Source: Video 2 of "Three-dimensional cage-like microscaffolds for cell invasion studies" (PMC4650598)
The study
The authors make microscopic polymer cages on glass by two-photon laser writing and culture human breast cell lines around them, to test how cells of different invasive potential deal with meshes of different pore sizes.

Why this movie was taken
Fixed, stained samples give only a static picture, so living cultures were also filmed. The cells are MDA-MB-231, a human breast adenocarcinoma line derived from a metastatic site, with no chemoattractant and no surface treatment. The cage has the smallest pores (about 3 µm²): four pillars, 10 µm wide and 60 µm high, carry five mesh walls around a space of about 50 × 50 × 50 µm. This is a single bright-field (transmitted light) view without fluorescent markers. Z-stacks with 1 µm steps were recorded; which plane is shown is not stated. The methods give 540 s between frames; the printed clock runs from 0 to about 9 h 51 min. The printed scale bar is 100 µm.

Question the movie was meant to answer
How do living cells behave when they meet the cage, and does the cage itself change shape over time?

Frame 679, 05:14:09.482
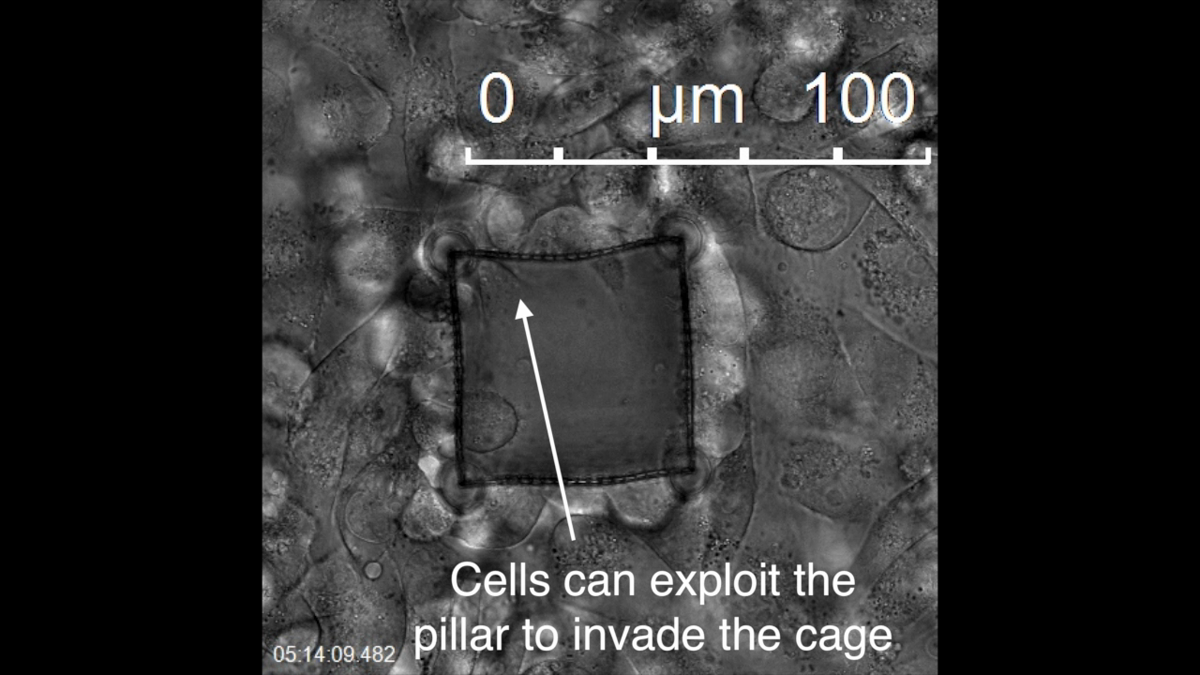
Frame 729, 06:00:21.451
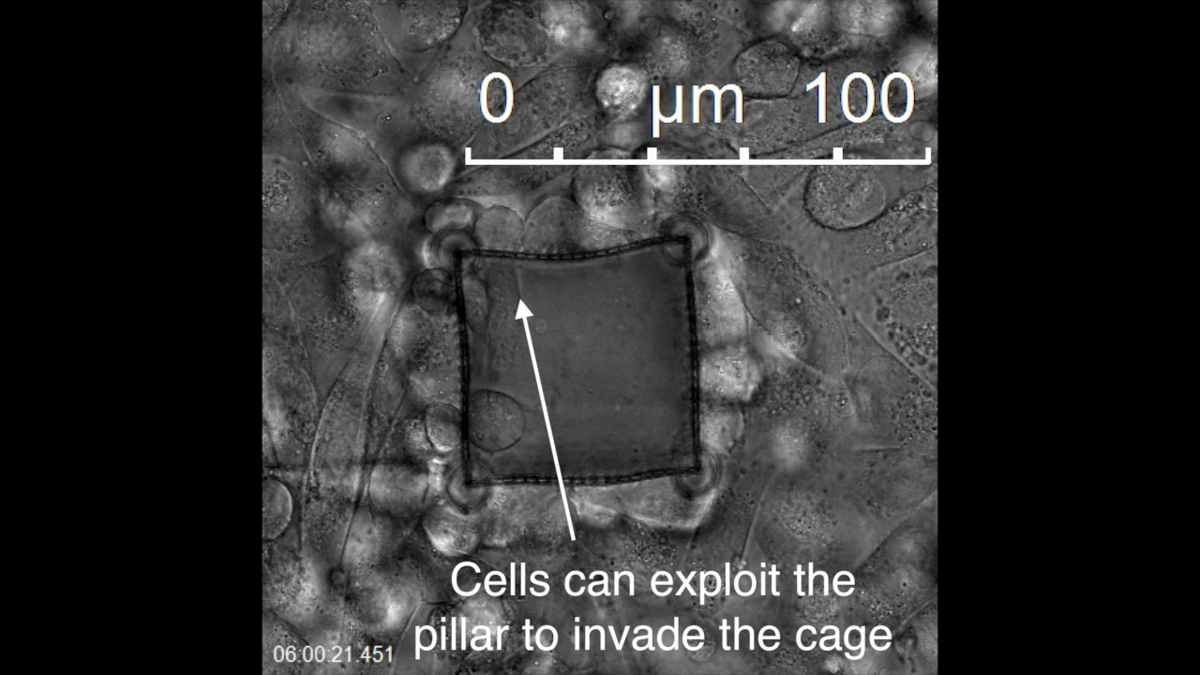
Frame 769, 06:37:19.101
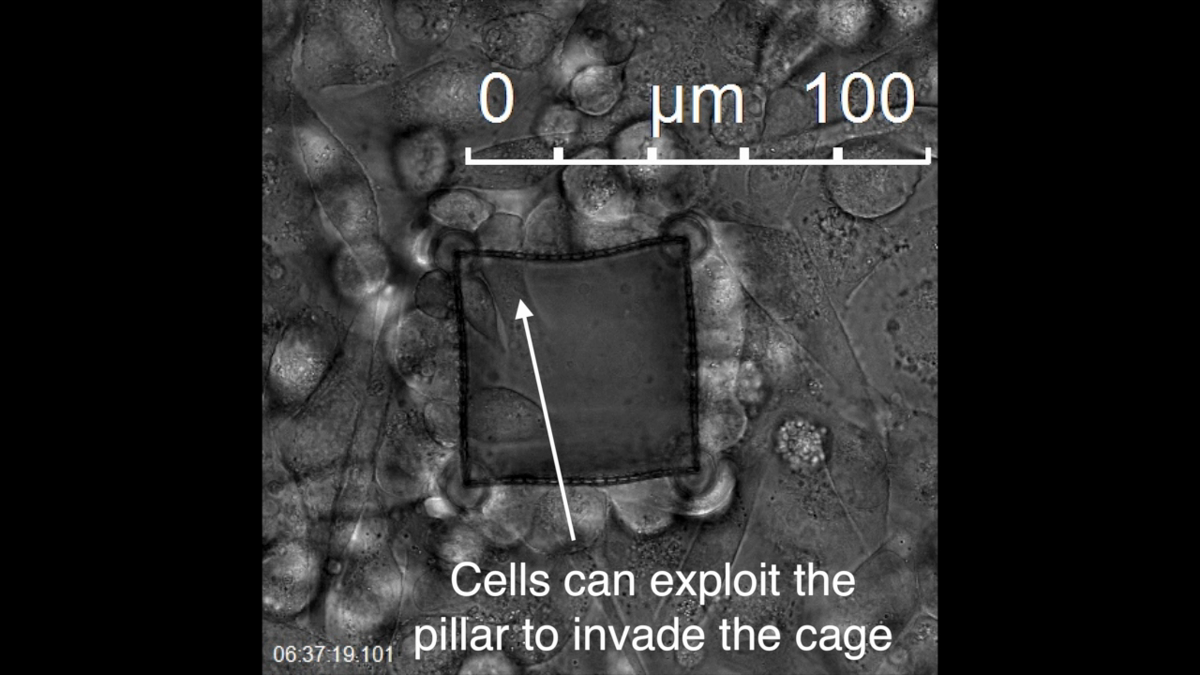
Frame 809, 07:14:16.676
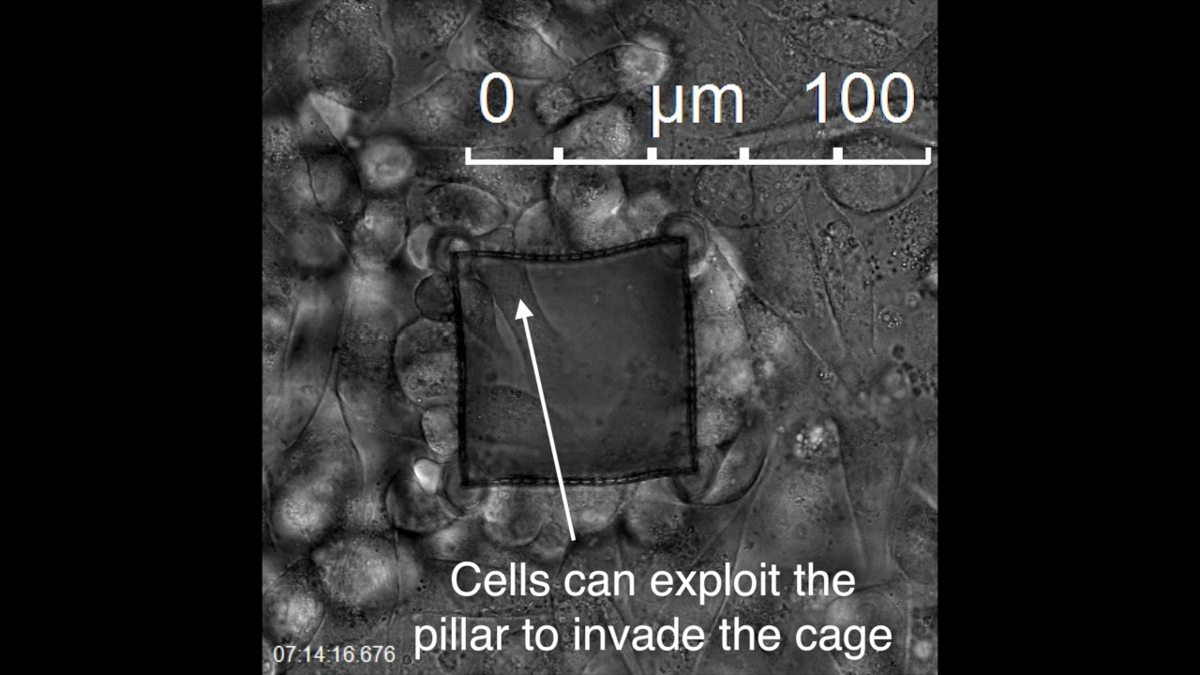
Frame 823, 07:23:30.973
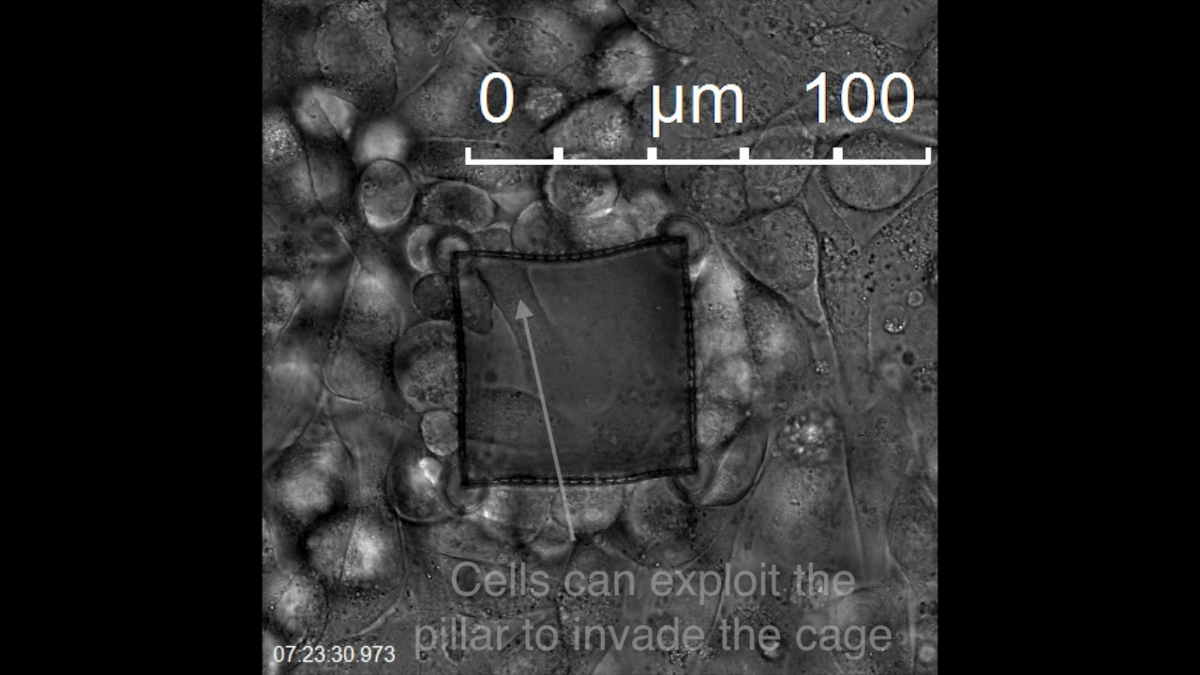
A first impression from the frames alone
A pillar-side cell may have brought its nucleus into a cage with about 3 µm² pores. Seen: the strip enters by 05:14, lengthens, never rounds, and ends as a spread body roughly 30 by 13 µm. From about 09:14 it contains a faint pale oval, about 8-10 µm across and fringed by granules. Known: in other confined systems, rigid pores below about 7 µm² usually stop the nucleus unless the matrix can be digested. Inference: either the nucleus deformed unusually, or the pillar-mesh junction offers a wider gap than the nominal pore. The authors label a pillar route, but the movie does not show whether the body followed. No crossing is resolved, and a cell in another plane is not fully excluded.

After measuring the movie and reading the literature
Breast cancer cell, perhaps its nucleus, enters cage
One breast cancer cell beside a pillar slides much of its body into a cage with very small holes; whether its nucleus came too is only suggested by a faint oval, but the authors already found stained nuclei in most such cages.

What is missing comes first. There is no nuclear stain, no z-stack and no measured opening, so nuclear entry cannot be proved here. Two image tests that could have supported the oval did not. Its brightness is matched by 0 to 90 of 143 empty-cage positions depending on the frame, is as strong 14 µm from the wall before any oval is visible, and the measure failed on an outside nucleus. Dark granules, counted with a detector that does separate a granular cell from empty cage, are not consistently fewer in the oval.

What is seen concerns one cell in one movie. MDA-MB-231 cells crowd around a cage whose openings are far smaller than a nucleus. A granular strip is inside by 05:14 beside a pillar, lengthens, never rounds, and ends as a spread body about 27-30 by 12-14 µm. The first reader said the movie does not show whether the body followed. It gives some evidence that it did: about 6 µm inside the wall the strip stays about 9-11 µm wide until about 08:56, then thins within an hour to about 3-4 µm while the body remains. Its contents drift inward 2.8-5.4 µm over the last frames, whereas empty cage moves -0.9 to 1.5 µm. In the other movie, one of two entering bodies ends with a similar thin stalk.

By eye, from frame 939, the body holds a pale zone about 8 by 10-12 µm with an inner ring near 3 µm. An outside spread cell shows a similar ring, which I read as a nucleolus. I infer a nucleus at about 60%. Because the oval moves with the body, its drift does not identify it. The time of entry is also open.

The paper removes most of the surprise. Fig. 3E marks this same strip as a cell entering by a pillar. Invasion was scored by stained nuclei: 94% of small-pore cages for this line. Fig. S8 shows nuclei caught in the mesh, and Fig. 4 shows labelled cells inside small-pore cages. What is left as new is one cell's rear-narrowing time course.

The cause is untested. Openings beside one pillar in Fig. 1A look no larger than mesh pores, in one dried cage seen obliquely. Passage through small rigid pores is known elsewhere, as for U2OS through 3 µm diameter pores. This is an ordinary event for the system. A nuclear label with full z-stacks, and openings measured in liquid, would settle it.

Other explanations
1. The oval is a vacuole or clear cytoplasm and the nucleus is still outside: about 25%. For: the failed contrast and granule tests; another lobe in that corner also holds a pale round zone. Against: the inner ring and the thinned rear.
2. The body entered at another height, or the focal slice changed; rear narrowing is then partly a plane effect: about 10%. Cannot be excluded without z-stacks.
3. The cell is above or under the cage: about 5%. For: plane unstated. Against: sharp in the same image as the walls; mesh appears to reach close to the glass in SEM; authors with z-stacks label it as entering.
ROUTE (separate): wider pillar-mesh gap or nominal pore. Openings beside 1 pillar in 1 dried cage look about 1.3 x 1.6 µm by eye, uncorrected for tilt, similar to the mesh. No support for a wide gap, but not settled.
ALSO: if the nucleus came in, it may have been inside already by about 07:50 (849), since the pale contrast at 14 µm is present then. Timing is therefore open.

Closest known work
NEAREST: PMC4650598 (source, opened). Same movie, cell, line and cage; pillar entry and stained nuclei inside S cages. Left as new: only the rear-narrowing time course of one cell and an unproven oval.
PMC12666542 (opened in part): U2OS through rigid 3 µm diameter pores, 38.7% by 36 h, about 1% or less through 1 µm. Different line and device; 3 µm diameter is about 7 µm².
PMC7552489 (opened in part): live MDA-MB-231, nucleus centred over and leading through 8 µm pores. Same line; larger pores, Matrigel.
PMC6015082 (opened in part): MDA-MB-231 in collagen, and channels with 2.5 µm constrictions. Mostly digestible matrix.
PMC8928808 (opened, no passage matched; abstract only): nuclear rupture after migration through small pores.
The about 7 µm² limit for undigestible matrix (Wolf et al. 2013) is from memory; the search did not return it.

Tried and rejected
Pale-oval brightness: cited in my first version; dropped as support after control positions, earlier frames and an outside nucleus showed it is not specific.
Granule clearing: first count noise-limited; repeated with working positive and negative controls, still no consistent clearing.
Patch-match score: no better than empty patches.
Drift as proof of a nucleus: the body ahead drifts too, only somewhat less.
Tracing the oval before 939 to catch the crossing: unreliable.
Wide pillar-mesh gap: no support in one SEM view.
Fixed kymographs: disturbed by captions and a neighbouring lobe.

